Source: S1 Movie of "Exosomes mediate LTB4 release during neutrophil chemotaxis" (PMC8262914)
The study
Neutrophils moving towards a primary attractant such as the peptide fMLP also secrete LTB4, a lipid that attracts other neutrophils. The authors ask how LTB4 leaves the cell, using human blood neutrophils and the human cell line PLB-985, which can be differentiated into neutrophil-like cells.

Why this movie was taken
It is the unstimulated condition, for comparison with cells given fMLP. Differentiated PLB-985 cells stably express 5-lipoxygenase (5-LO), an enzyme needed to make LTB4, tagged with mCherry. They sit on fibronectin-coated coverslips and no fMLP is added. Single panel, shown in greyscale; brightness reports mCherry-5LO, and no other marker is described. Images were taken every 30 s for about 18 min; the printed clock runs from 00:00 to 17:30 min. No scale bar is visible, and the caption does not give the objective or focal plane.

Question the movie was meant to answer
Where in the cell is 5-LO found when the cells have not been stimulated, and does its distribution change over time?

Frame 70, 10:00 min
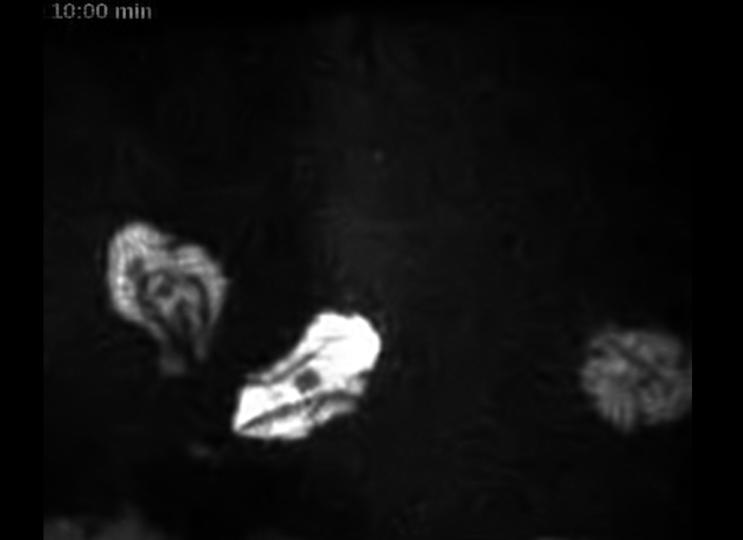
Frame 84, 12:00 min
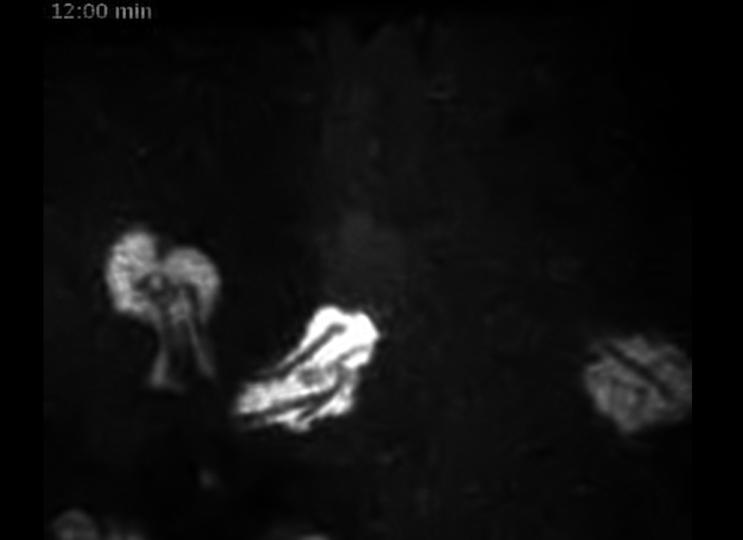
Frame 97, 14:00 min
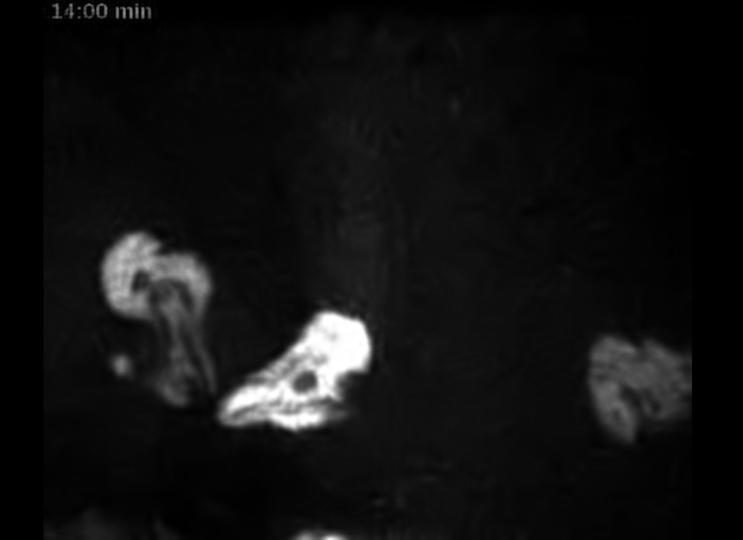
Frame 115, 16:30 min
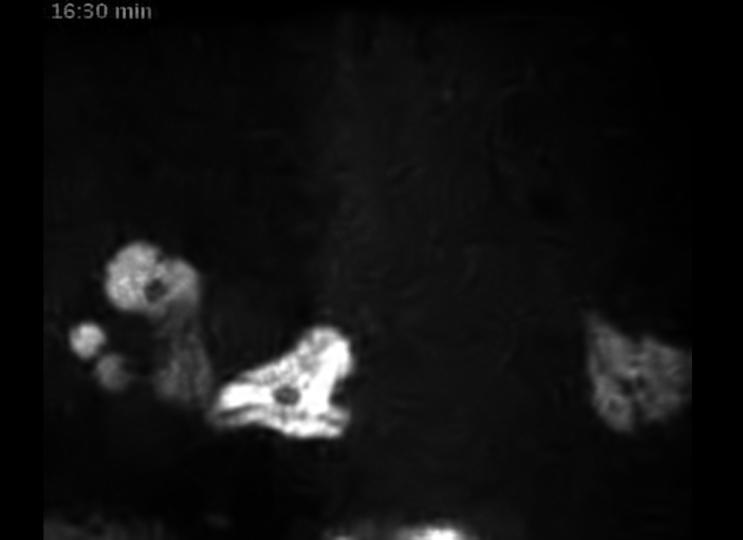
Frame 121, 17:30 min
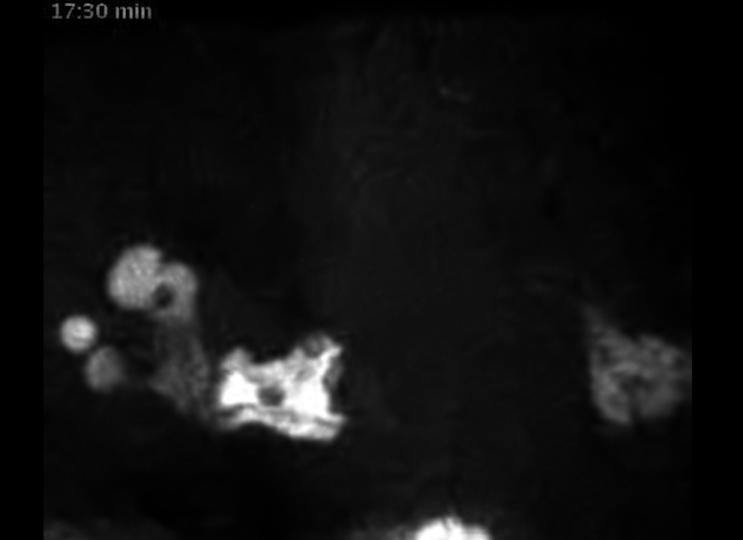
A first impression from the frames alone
Two smooth, rounded 5-LO-containing bodies separate from the tail region and grow. Seen: one small body appears around 13:30 to 14:00 and a dimmer one follows near a side bulge of the dim tail by about 14:30. Both move away together and enlarge, and the leader becomes brighter than the crescent cell's lobes. Unlike the other labelled bodies, they are smooth and show no grooves or dark gap. Inference: they could be swelling uropod blebs, cytoplasts being shed, or two lobes of another cell's nucleus descending into focus. Shed bodies of this size carrying 5-LO without stimulus would be notable, and they would be far larger than exosomes. Growth with rising brightness also fits a cell entering focus, which I consider at least as likely.

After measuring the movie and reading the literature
Two labelled balls grow beside one resting nucleus
In one unstimulated cell, two rounded bodies carrying the fluorescent enzyme appear beside the thin rear part of its nucleus and grow over four minutes; they may be new lobes or blebs of that nucleus, but another cell's nucleus drifting into focus is almost as likely and this movie cannot decide.

What cannot be tested comes first: there is no z-stack, DNA stain, membrane dye or death marker, and S1 is the only unstimulated movie. This is one event beside 1 of 3 nuclei followed throughout, and it appears in 0 of 3 other movies opened, all fMLP-treated.

The bodies themselves are real. The file contains 31 distinct images, eight covering the event. The site is at background through 12:30. A spot at 13:30 becomes an unsaturated ball about 30 px across by 17:30, having moved 63 px; a dimmer partner is separable from 14:30. Three parts of the first description need narrowing. The leader exceeds the crescent's brightest area only in the last image. The spacing widens from 24 to 42 px rather than staying fixed. Separation from the tail is not shown, since a weak bridge remains in late frames. Smoothness overlaps other nuclei.

The paper's text and DAPI figure place resting 5-LO in grooved nuclei, so the 'crescent cell' is a nucleus. In fMLP-treated cells the cytoplasm is much dimmer than the nucleus. A ball of nuclear brightness is therefore unlikely to be a plain cytoplasmic bleb or shed cytoplast. It is either part of a nucleus or a product of nuclear leakage or cell death (inference).

Whose nucleus is open. Main mass plus tail fell 25% in 3.5 min, against 4-6% in three earlier windows, roughly twice as steeply as either control nucleus. The uncorrected total including the bodies stayed at 917-983 thousand units. This suggests transfer from the neighbouring nucleus, which also rounded.

Three checks went against a clean transfer. Corrected by the controls, the loss covers only 34-71% of the bodies' final signal. Step by step, loss and gain do not match (r = +0.44, where transfer predicts a negative value). Tighter regions show the total rising 5-14% after 11:30. All nuclei also dimmed and recovered just before first sight, and the growth curve is compatible with a sphere settling into focus.

I therefore put same-cell nuclear lobes or blebs at about 40%, a second cell's nucleus entering focus at about 35%, death-related change at about 15%, and cytoplasmic blebs at about 8%. The nearest opened paper is a review describing deformable neutrophil nuclei and nuclear blebbing in NETosis. At most, this adds one live, unstimulated example. I found no mention of it in the source passages read. It carries no implication for exosome release.

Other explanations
RIVAL 1: nuclear lobes of a second cell entering the focal plane. About 35%. For: dimming and recovery of all 3 nuclei at 12:00-13:30; A's area rises and levels off as a settling sphere would (residual 28 px for that curve against 38 for steady radius growth, but with one more free parameter, so not decisive); the control-corrected budget leaves roughly 30-65% of the bodies' signal unexplained by the neighbour; the steps do not match; cells cluster in S1A Fig. Against: the neighbour's extra loss would be coincidence; the faint bridge; A is only 30 px across where the other nuclei are about 90-150 px; A was compact when first seen and did not sharpen (edge 4-5 px early, 7-8 px late), though optical sectioning weakens that.

RIVAL 2: death-related change (apoptotic blebs or an early NETosis-like nuclear change). About 15%. For: round smooth bodies, a rounding and shrinking nucleus. Against: no visible condensation or diffuse release; no marker.

RIVAL 3: plasma-membrane or rear-end blebs, or shed cytoplasts, filled with cytoplasmic 5-LO. About 8%. For: position by the tail. Against: cytoplasm is far dimmer than nucleus in S2 and S3, while A reaches nuclear brightness. Dimmer B is less strongly excluded.

RIVAL 4: display or compression artefact. About 1%: present in 8 successive distinct images, unsaturated. Exosomes are excluded as individual objects by size (resolved bodies against about 0.1 micrometre).

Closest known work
NEAREST, opened in passages: PMC6288403 (review). Same: neutrophil nuclei are very deformable, and nuclear rounding and blebbing are described for NETosis; it says rupture and repair during migration are not yet described in neutrophils. Left as new, if the bodies are nuclear: one live example, in an unstimulated, unconfined cell of a neutrophil-like line, of two bodies growing beside a shrinking nucleus.

PMC8262914 (source; passages): same cells, nuclear 5-LO at rest; event not mentioned in what was read.
PMC10309577 (passages): lobed primary neutrophil nuclei in narrow channels; differs in confinement.
PMC13160171 (preprint, passages): HL-60/S4 nuclei with envelope sheets joining lobes and microlobes, a possible counterpart of the thin grooved tail; electron microscopy, not live.
PMC4490561 (passages): apoptotic monocytes form 1-4 micrometre beads on strings; these exclude nuclear DNA.
PMC13761373 (abstract opening only): nuclear blebs in other cells followed by NLS-GFP.

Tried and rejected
Signal conservation as proof of transfer: rejected after control correction (34-71% explained), a stepwise test of the wrong sign (r = +0.44) and tighter regions. The first fixed region was flat within about 5% from 13:30 to 17:30, but its right edge lies close to the bright neighbour and its total is region-dependent. Half-maximum values for B before 16:30: merged with A. Frame 1 watershed: nuclei merged. Edge sharpness and growth-curve shape: not decisive between inflation and entry into focus. Smoothness as a unique mark: overlaps other nuclei. Physical size: no scale bar.

